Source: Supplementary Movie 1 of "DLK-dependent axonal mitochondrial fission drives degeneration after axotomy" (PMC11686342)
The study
The authors cut single axons of cultured human neurons (i3Neurons, glutamatergic neurons derived from WTC11 iPSCs) with a two-photon ablation laser and film how the injured axon and its cell respond, focusing on the part of the axon still connected to the cell body.

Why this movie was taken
It is part of the basic description of the injury response, apparently in wild-type neurons with no drug (no treatment is named for this movie). Neurons carry a mitochondria-targeted GFP (green), so the signal reports mitochondria; the axon itself is not labelled. Cells were plated in the centre of the dish so that axons grow outwards and single axons can be imaged. One panel. By the methods, five images were taken before the cut, then imaging continued for about 5 min, one image every 5 s; the printed clock, labelled "sec", appears to read min:s, from 00:00 to 05:20. The cut is therefore expected about 20-25 s into the movie; neither its moment nor its position is marked in the frames shown. Scale bar 25 µm.

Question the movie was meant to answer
Do the mitochondria in an axon change after the axon is cut, and if so how, how soon and where?

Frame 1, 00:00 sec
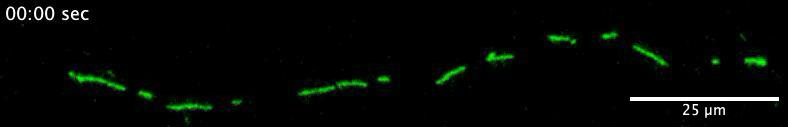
This axon belongs to a human iPSC-derived glutamatergic neuron and is still in its pre-injury state, with its mitochondria elongated and strung out in single file. Mitochondrial GFP marks about a dozen of them along roughly 120 µm of axon. Several are rods about 5-10 µm long, the longest perhaps two lying end to end, and a few are short pieces of 1-2 µm. The unlabelled axon can be inferred from the gently curving path they share, and the dark gaps between them are stretches of axon without mitochondria, not breaks.

In axons generally, kinesin and dynein carry some mitochondria along microtubules while many stay docked, supplying ATP and buffering calcium locally. Their length reflects a balance between fusion, by mitofusins and OPA1, and Drp1-driven fission. The mostly elongated shapes here suggest a healthy, unstressed axon, although one frame cannot show motility, membrane potential or fission rate.

The laser cut, expected some 20-25 s in, should open the membrane, letting calcium flood in and disturbing ion balance and the cytoskeleton until the end seals. The test is whether mitochondria then stop, swell, fragment or lose signal, and whether any change spreads from the cut or appears everywhere at once. Which end leads to the cell body is not marked.

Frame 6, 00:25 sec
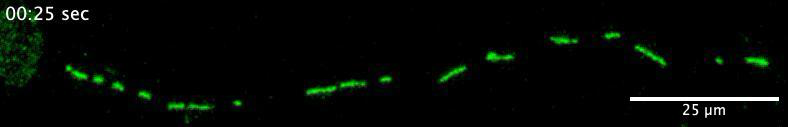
The axon has very probably just been cut beyond the end of its visible stretch, and its mitochondria are already dividing, nearest the injury first. They kept their shapes through 00:20. At 00:25 a hazy, granular patch appears about 4 µm from the nearest mitochondrion, too suddenly for a cell. The same study's calcium and drug-treated recordings gain a similar mark at 00:25 where the laser cuts, so it very probably marks the ablated spot. In the same 5 s step the nearest mitochondrion, roughly 10 µm long, becomes three pieces, and a 7 µm one, 20-30 µm from the patch, nearly pinches in two. The next pair, 45-56 µm away, shortens by about 1 µm on its injured side; the faint link between its halves dims, but it had flickered before the cut. Those farther away look unchanged.

That gradient suggests a signal from the wound, probably calcium entering the opened axon. In a companion recording calcium rises along all of the roughly 150 µm in view within one 5 s step, so distant mitochondria may see calcium already and simply respond later. In other neurons matrix calcium uptake constricts the inner compartment independently of the outer membrane (PMC5472732), and matrix GFP cannot tell this from very fast Drp1 fission. Given the study's focus, this is probably the segment still attached to the cell body.

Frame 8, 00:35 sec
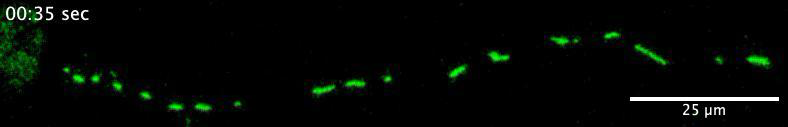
The mitochondrial response is spreading along the axon away from the injury, with divisions being completed near the wound and shortening farther out. The pinch seen 20-30 µm from the patch is now a clear gap. The pair 45-56 µm away, still faintly linked at 00:25, has drawn apart to leave almost 2 µm without GFP, so matrix continuity there is lost too. The mitochondrion nearest the injury loses its tip. By 00:30 the next two rods, some 65-80 µm away, are shorter, and by 00:35 they have gone from about 4.5 to 3-3.5 µm. Near 90 µm a small dot was already marked off from its rod by a notch before the cut; that notch now deepens. The long rod at about 100 µm and those beyond keep their length.

Several rods draw in mostly at their wound-facing ends while their far ends hold still, so this is shape change rather than axon retraction or transport. The staggered timing fits either a signal that travels or one that arrives almost everywhere at once but acts more slowly where it is weaker; the companion calcium recording, which rises along its whole field within 5 s, favours the second. Elsewhere, calcium can fragment mitochondria through Miro1 without Drp1 (PMC6798875), a candidate alongside fission.

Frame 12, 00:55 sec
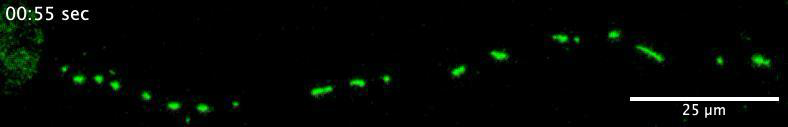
The mitochondrial response now extends through the far end of the visible axon, but it has become slower and milder, with shortening and rounding rather than new divisions. The long rod about 100 µm from the patch, unchanged at 00:35, starts to draw in by 00:40 and loses nearly 1 µm, mostly at its far end, so wound-facing retraction is not a rule. A short rod just before it and the last mitochondrion, near 125 µm, both shorten by about 0.7 µm around 00:45. The pair that separated at about 50 µm pulls farther apart as its halves shorten. Nearest the wound, one fragment slides about 0.7 µm away from the cut toward the next, which edges back to meet it; their new gap is narrowing, though the two stay distinct. Most other mitochondria barely change position, so neither transport nor bulk axon retraction explains the shortening.

The distal lag is probably a slower reaction to a weaker stimulus, since calcium in the companion recording was already high along its whole field soon after the cut, although that was another preparation and this GFP does not report calcium. In chick sensory axons, injury-induced shortening needs calcium uptake into mitochondria (PMC8209475), and the time to fill the matrix could set such a lag. GFP stays confined to bright bodies, which argues against widespread matrix rupture; its summed signal has dimmed by roughly 15%, which bleaching may explain.

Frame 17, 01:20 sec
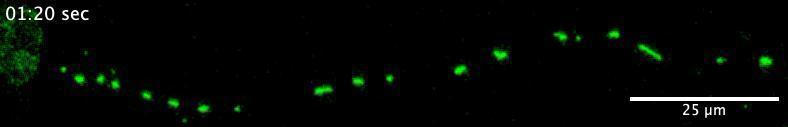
The mitochondria have entered a slow plateau, about a minute after the cut: the early fission has produced no further pieces, and only gradual compaction continues. The same fragments can be followed throughout, and those nearest the wound remain separate. Midway along, two rods shorten by another 0.5 µm or so. The clearest change is at the far end, about 120 µm from the patch, where the last mitochondrion goes from roughly 3 to just over 2 µm and becomes nearly round. The long rod near 100 µm shortens by at most about 0.5 µm and stays distinctly elongated, so mitochondria respond unequally even in the same stretch.

None visibly re-elongates or fuses, and none travels more than about 1 µm. The fast trigger, probably calcium, may have subsided while shape remodelling lags, or may persist at a lower level; matrix GFP cannot distinguish these. Retained GFP still argues against widespread matrix rupture.

The patch has lasted nearly a minute, making persistent laser damage likelier than a transient bubble.

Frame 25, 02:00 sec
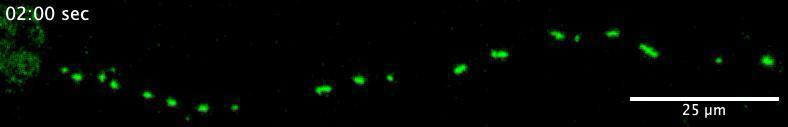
The axon's mitochondria mostly hold their post-injury shapes, but the response is not finished: the long rod about 100 µm from the patch is still contracting. It loses almost 1 µm over these 40 s, in small steps, drawing in mainly from its far end and becoming slightly stubbier. With no visible division or shed piece, this looks like remodelling of one intact mitochondrion, its matrix probably redistributing into a shorter, thicker shape. Drp1 fission need not be involved; calcium- or Miro1-linked shape change, altered tethering to the cytoskeleton, or osmotic swelling could each do it.

Most other mitochondria were already compact and change little in shape. A few slip by about 0.5 µm toward the injury, among them a small piece some 33 µm from the patch and the rod near 90 µm, which leaves its neighbouring dot farther behind. These slow, local shifts look like loosened anchoring rather than transport. The wound-side fragments remain distinct and none re-elongates, so recovery has not visibly begun about 95 s after the cut. The mark at the cut persists in place, as expected of laser-damaged material.

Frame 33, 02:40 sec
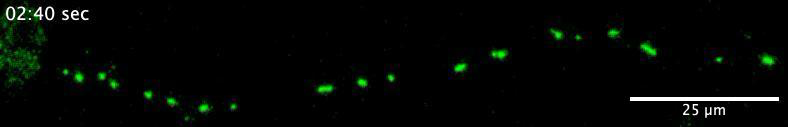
The axon's mitochondria have settled into a compact, separated state, and the response is nearly over in the visible stretch. Over these 40 s, none divides, fuses or clearly re-elongates. The long rod about 100 µm from the patch shortens by no more than about 0.5 µm, so even this late responder is levelling off.

The stability suggests that the early divisions and shortening are not simply a brief elastic deformation that springs back once the initial trigger fades. Reversal probably needs slower fusion and stretching along microtubules, and about 135 s after the cut is too soon to call the change permanent. Retained GFP still argues against widespread matrix rupture.

One mitochondrion midway along creeps about 0.5 µm away from the injury while its neighbours move less, which is too little for sustained motor transport. Calcium can halt mitochondria through Miro1 in other neurons, but these were largely still before the cut, so arrest cannot be claimed here.

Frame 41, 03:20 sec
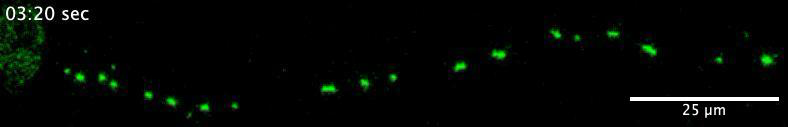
The mitochondria hold their compact, separated shapes almost three minutes after the cut, with no visible division, fusion or clear re-elongation. Even the late-responding rod about 100 µm from the patch keeps its length within frame-to-frame flicker, so the shape response has effectively reached a plateau.

The one consistent change is positional: three neighbours some 50-60 µm from the patch creep together about 0.4-0.5 µm away from the injury, while mitochondria on either side barely move. Their shared, slow drift extends the single-mitochondrion creep noted earlier. It probably reflects local sliding or relaxation of the axon and its cytoskeleton rather than motors hauling each organelle separately. Retraction of the whole cut end should have moved the wound-side fragments too, and they stay put.

Lasting compaction with GFP retained suggests a stable remodelled state without widespread matrix rupture, but it does not show whether these mitochondria are still polarised or making ATP.

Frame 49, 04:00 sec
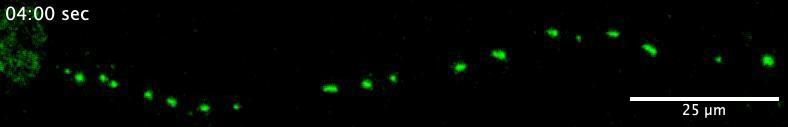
The axon's mitochondria stay compact about three and a half minutes after the cut, with no new division, clear re-elongation or fusion, so the plateau holds. What changes is the spacing of one pair. About 88-93 µm from the patch, the mitochondrion with the small dot beside it shifts roughly 0.5 µm toward the injury, mostly between 03:45 and 03:55, while the dot edges slightly the other way. Their gap widens from about 3.5 to 4.3 µm between centres.

This independent movement suggests that the two are not rigidly joined, although a thin outer-membrane tube without matrix GFP could still link them. The dot was already set off by a notch before the cut, so injury cannot be credited with starting that separation. The shift is a single short step with neighbours still, which suggests local slipping of a tether or a brief motor tug rather than axon retraction or sustained transport. Midway along, the earlier shared creep is slowing: two of the three neighbours move only another 0.3 µm, and the third holds still. Near the wound, one fragment edges about 0.3 µm toward the next and the others stay put, so mechanical disturbance there remains small.

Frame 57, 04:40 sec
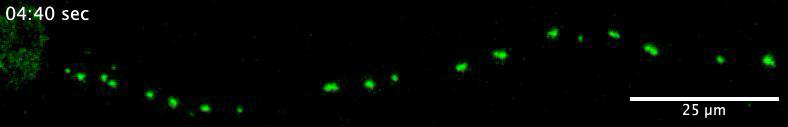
The mitochondria remain compact and separated more than four minutes after the cut, with no new division, fusion or clear re-elongation. Rods midway along and near 100 µm keep their lengths within frame-to-frame flicker, so recovery has not visibly started.

The clearest change is a small mitochondrial piece about 30 µm from the patch, which creeps roughly 0.5 µm away from the injury, mostly after 04:20. Its neighbour on the wound side moves much less, so their gap opens slightly. Several mitochondria farther along shift only 0.2-0.3 µm the same way, near the measurement limit, while those closest to the wound hardly move. This looks like slow relaxation or sliding of the axon's cytoskeleton, with perhaps some extra slip of a loosely tethered small piece; sustained motor transport would normally cover such a distance in seconds.

The pair that separated near 85-90 µm stays apart, so that step was not elastic recoil.

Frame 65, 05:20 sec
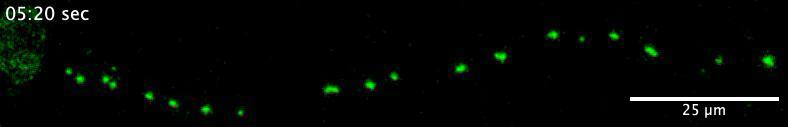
The axon's mitochondria end the movie still compact, almost five minutes after the cut. None divides or re-elongates in these last 40 s. The one notable shift is near the wound, where two fragments of the first mitochondrion to divide draw to about 1.5 µm between centres, and their signals now partly overlap. They still show two bright centres, so contact is possible but fusion is not shown. The small piece about 33 µm from the patch nearly stops creeping.

Overall, this axon's mitochondria changed within seconds near the wound and over about the next 20 s farther along, then slowly compacted to a plateau. Some 13 bodies became 19 pieces: four arise from the two mitochondria nearest the cut that divided, and two from an already constricted pair and an already notched rod that separated fully. The outward order supports a wound-derived signal, probably calcium, while persistent shapes suggest that any recovery by fusion takes longer than this. The GFP stays within discrete bodies, which argues against widespread matrix rupture, but its summed signal has fallen by about 40%; bleaching is likely, and gradual loss cannot be excluded. Membrane potential, ATP production and Drp1 dependence remain untested.

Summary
Mitochondria in this human neuron's axon form a chain of local ATP suppliers and calcium buffers, with shapes set by fission, fusion and attachment to the cytoskeleton. From 00:00 to 00:20 the mitochondrial GFP shows a resting state of about 13 bodies, mostly elongated and nearly still. The axon was very probably cut just before 00:25, when a granular patch, the laser's mark, appears beyond one end. In that same 5 s step the two mitochondria within about 30 µm of the patch divide or nearly divide, and a faintly linked pair near 50 µm shortens, separating by 00:35. Shortening reaches 65-90 µm by 00:30-00:35 and the far end, near 125 µm, by about 00:45. Compaction then slows. A long rod near 100 µm keeps contracting until about 02:40, after which some 19 compact pieces persist to 05:20 with no clear fusion or re-elongation. The outward order suggests a signal from the wound, probably calcium, acting later or more weakly farther away. Most mitochondria stay within about 1-2 µm of their positions, so axon retraction does not explain the change. GFP stays inside discrete bodies, arguing against widespread matrix rupture, though its summed signal falls by about 40%, probably in part by bleaching.

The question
Yes: the mitochondria change from elongated rods to short, rounded, separated bodies. The change begins within about 5 s of the probable cut, nearest the injury, and reaches the whole visible stretch within about 20 s. Fragmentation is clearest near the wound; farther away shortening dominates. The movie answers whether, how and how soon clearly for this axon: compare 00:20 with 00:25, then 00:30-00:55, with 02:00-05:20 showing persistence. Where is answered partly, because the cut and the cell-body direction are unmarked. The mechanism is not answered here: calcium, Drp1 and membrane potential were not measured in this axon. The study's other recordings show calcium rising with the cut, and with the calcium chelator BAPTA a much smaller, slower rise; a BAPTA-treated axon still divides its mitochondria next to the cut but keeps distant ones longer. These are single examples, and one axon without an uncut or off-target-laser control cannot establish generality.

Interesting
1. The visible front seems to slow, covering about 55 µm in the first 5 s and some 70 µm in the next 15 s. A calcium front that slows by buffering is not the best reading: a companion recording shows calcium high along about 150 µm within one 5 s step, and another shows fission crossing more than 200 µm within a 10 s interval. Distal mitochondria may instead react later, and the delay varies between axons, since in the vehicle-treated recording those 60-100 µm away change only after about half a minute or more. Confidence is moderate. Image calcium inside the mitochondria and their shape together in one axon, at faster frame rates, and fire the laser beside an axon as a control.

2. The rod near 100 µm shortens over about two minutes without visible division, so compaction may be separable from fission. I am confident of the shortening, less so of the mechanism. Compare Drp1 loss with Miro1 calcium-binding mutants, using an outer-membrane marker and super-resolution imaging.

3. Neighbouring mitochondria creep or step about 0.5 µm, sometimes together (03:20) and sometimes apart (04:00), and two wound-side fragments of one mitochondrion close from about 4 to 1.5 µm between 00:35 and the end. Local tethers may be slipping as the cytoskeleton relaxes, and the fragments could still be joined by outer membrane. Confidence is moderate for the movements, low for the cause. Track mitochondria against a microtubule or axon-membrane marker, in cut and uncut axons.

